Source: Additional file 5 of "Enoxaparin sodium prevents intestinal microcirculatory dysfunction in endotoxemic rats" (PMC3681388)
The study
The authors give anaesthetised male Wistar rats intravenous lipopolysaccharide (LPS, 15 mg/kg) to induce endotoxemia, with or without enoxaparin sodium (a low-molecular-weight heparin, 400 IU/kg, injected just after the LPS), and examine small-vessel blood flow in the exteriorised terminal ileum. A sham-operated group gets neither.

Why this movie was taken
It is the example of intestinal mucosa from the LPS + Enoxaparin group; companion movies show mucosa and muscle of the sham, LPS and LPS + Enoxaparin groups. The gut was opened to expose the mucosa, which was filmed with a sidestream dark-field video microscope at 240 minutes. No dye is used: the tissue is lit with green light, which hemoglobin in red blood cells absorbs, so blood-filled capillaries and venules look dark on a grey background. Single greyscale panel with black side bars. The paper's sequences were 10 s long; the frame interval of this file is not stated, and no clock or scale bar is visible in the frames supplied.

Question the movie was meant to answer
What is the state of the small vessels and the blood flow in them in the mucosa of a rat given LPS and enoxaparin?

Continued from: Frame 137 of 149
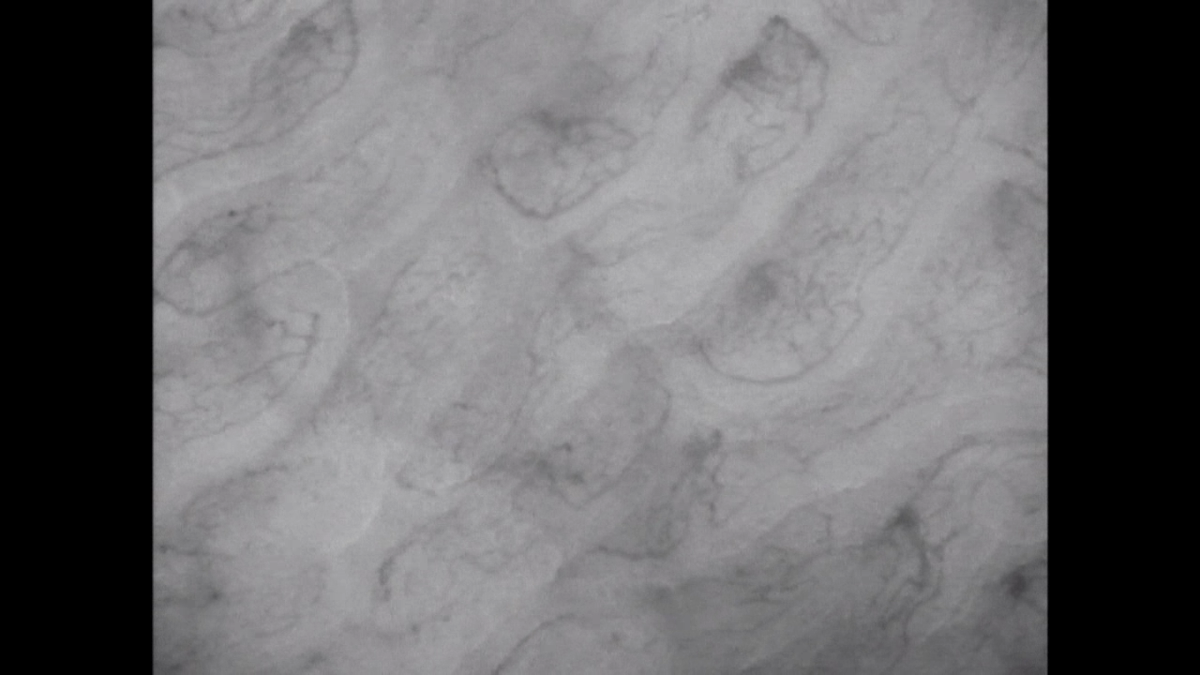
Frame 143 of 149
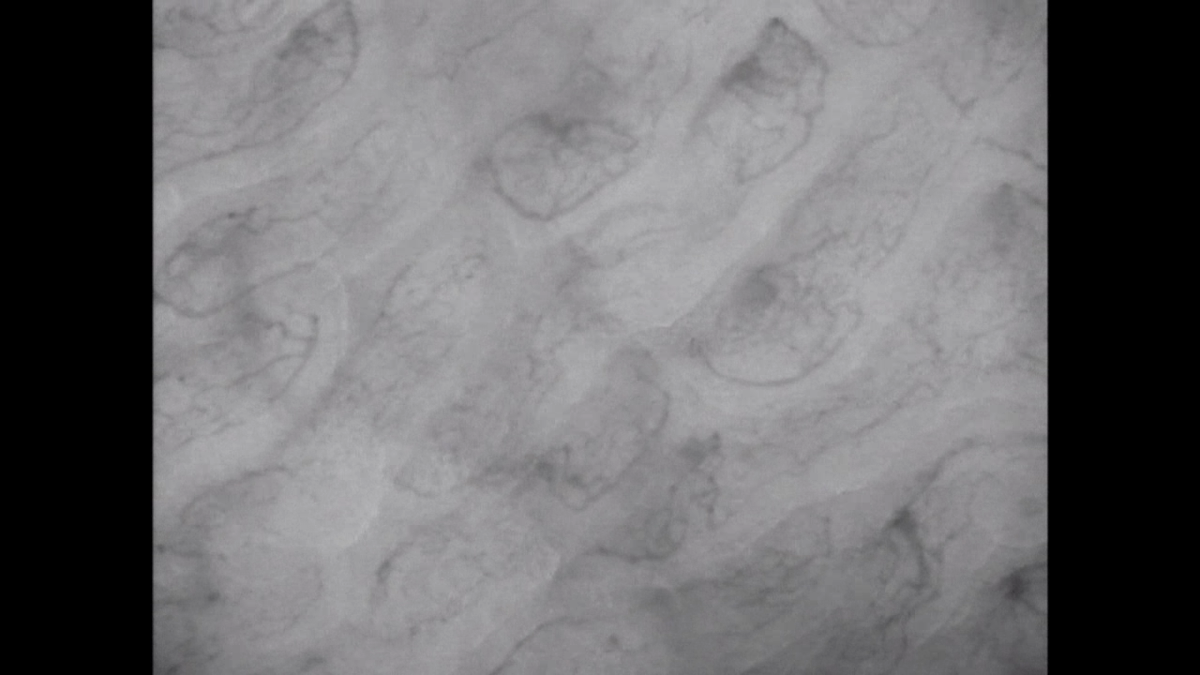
A plasma gap crosses another villus. In the arched marginal vessel next to the dark-capped villus, the end that had begun to empty refills while the pale stretch moves around the bottom of the arch and up the other side, leaving a continuous column behind. This adds one more vessel with direct flow.

In the neighbouring villus on the other side of the central one, the lower end of the thick marginal column keeps losing red cells, so the column grows shorter while its middle stays dark. Vessels close by keep their filling, so this is a local fall in supply and not a focus change; whether it is a long plasma gap or a lasting stop cannot be told yet. The central villus's upper margin darkens slightly for a few frames and eases back, possibly a red-cell group, though no leading edge can be followed and the mucosa is shifting. The arc-shaped vessel stays filled around its bottom without a new gap. Most of the bed remains open; enoxaparin's contribution remains untested.

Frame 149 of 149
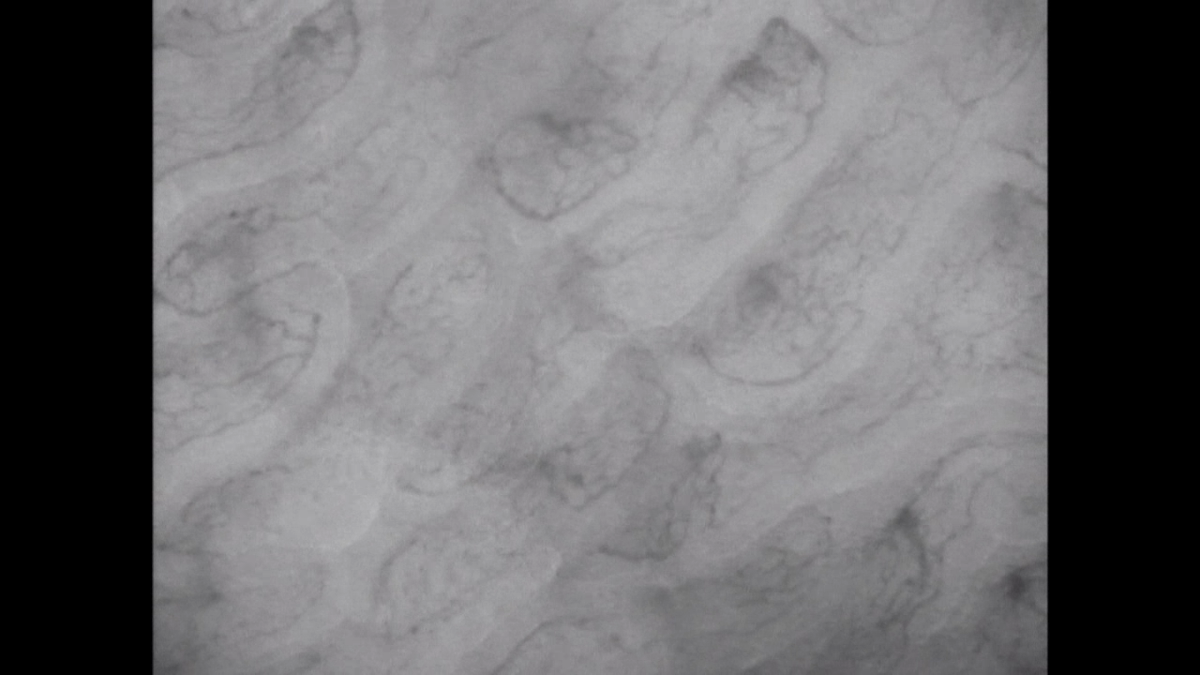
Most of the bed is still filled as the recording ends, but one vessel is running low. In the villus on the side of the central one away from the dark junction, the lower end of the thick marginal column is almost empty of red cells, and the paling now spreads up into its middle. The lowest part begins to darken again in the last frames, which fits a long, slow plasma gap moving up the vessel with red cells behind it. The recording stops before it refills, so a lasting fall in supply cannot be excluded. A small curved vessel at a nearby villus tip darkens slightly, too little to show that red cells are being diverted there.

The arc-shaped vessel stays filled around its bottom; the central villus's V-shaped bend softens, which is probably blur.

Across the movie, plasma gaps travelled in fixed directions through the arc-shaped, central and dark-capped villi, the junction branch and several other vessels, and refilled behind. That shows a widely open, unevenly supplied microcirculation four hours after LPS; whether enoxaparin preserved it requires comparison with the LPS and sham groups.

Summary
Each villus carries its own small circulation: a marginal vessel curves around the tip, a fine capillary mesh lies inside, and darker patches are probably collecting venules. Hemoglobin makes the contrast, so the frames show where red cells are. From frame 1 to 149 (about 10 s if the file matches the paper's sequences), nearly the whole bed stays filled and blood moves through much of it. Plasma gaps travel in a fixed direction and red cells refill behind them: in the arc-shaped vessel (frames 17–25, two gaps; 39–48; 112–121), the dark-capped villus (6–18, 44–57), the villus farthest from the junction (about 47–60), the branch into the dark junction (60–84), the villus with rung-like capillaries (97–106) and an arched vessel near the dark-capped villus (136–144). In the central villus one gap runs down one limb, around the V-shaped tip and up the other (110–135). Several of these flows head into dark patches, as drainage into venules would. One marginal column beside the central villus empties from its lower end after frame 134 and has barely begun to refill at the end. The whole mucosa also shifts rhythmically, which accounts for many brief changes in sharpness.

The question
The movie largely answers it. Small vessels in the mucosa of this LPS + Enoxaparin rat are mostly filled and flowing, with an uneven red-cell supply and no persistent plug seen. Direct flow is shown in at least seven separate vessels, and directional movement of red-cell patterns is measurable in 47 of 83 traced vessel segments (57%). The rest are too fine, too evenly filled or too soft to judge, not necessarily stalled. If the field is the 0.94 mm usual for these microscopes (PMC8084773) and the file lasts 10 s, the gaps move at roughly 0.1–0.5 mm/s. In the companion mucosa movies, the same measure gives 53 of 95 segments (56%) in the sham rat and 13 of 74 (18%) in the LPS rat. The LPS image is softer, which hides part of the movement but probably not all of the difference. This fits flow preserved near the sham level, but it is one movie per group, so it illustrates an effect of enoxaparin and cannot prove it. Unfractionated heparin improved villus microcirculation in dogs with septic shock (PMC8245220).

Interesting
1. Long plasma gaps alternate with red-cell trains, and the arc-shaped and central villi received gaps almost together near frame 112. A shared upstream branch taking a lean period is one explanation: red cells favour the faster branch at a fork and can leave the slower one nearly empty (PMC5114676). Changing arteriolar tone or slow leukocytes are others. I am confident of the gaps, not their cause. Labelling red cells and leukocytes while imaging the feeding arteriole would separate these.

2. The central villus's gap slows by about half after it rounds the tip, from about 11 to 5 pixels per frame. Side branches may draw off flow, or the second limb may be wider. Confidence in the slowing is high, in the cause low. Faster imaging with diameters measured along the loop would test it.

3. The tissue drifts and snaps back about every 18 frames, roughly 50 per minute if the file lasts 10 s. Breathing is likely, though gut contraction could contribute. The arc's three gap episodes each began 5–8 frames after a snap, but most cycles had none, so three cases cannot show a link. Recording respiration and arterial pressure alongside would show whether either paces flow.

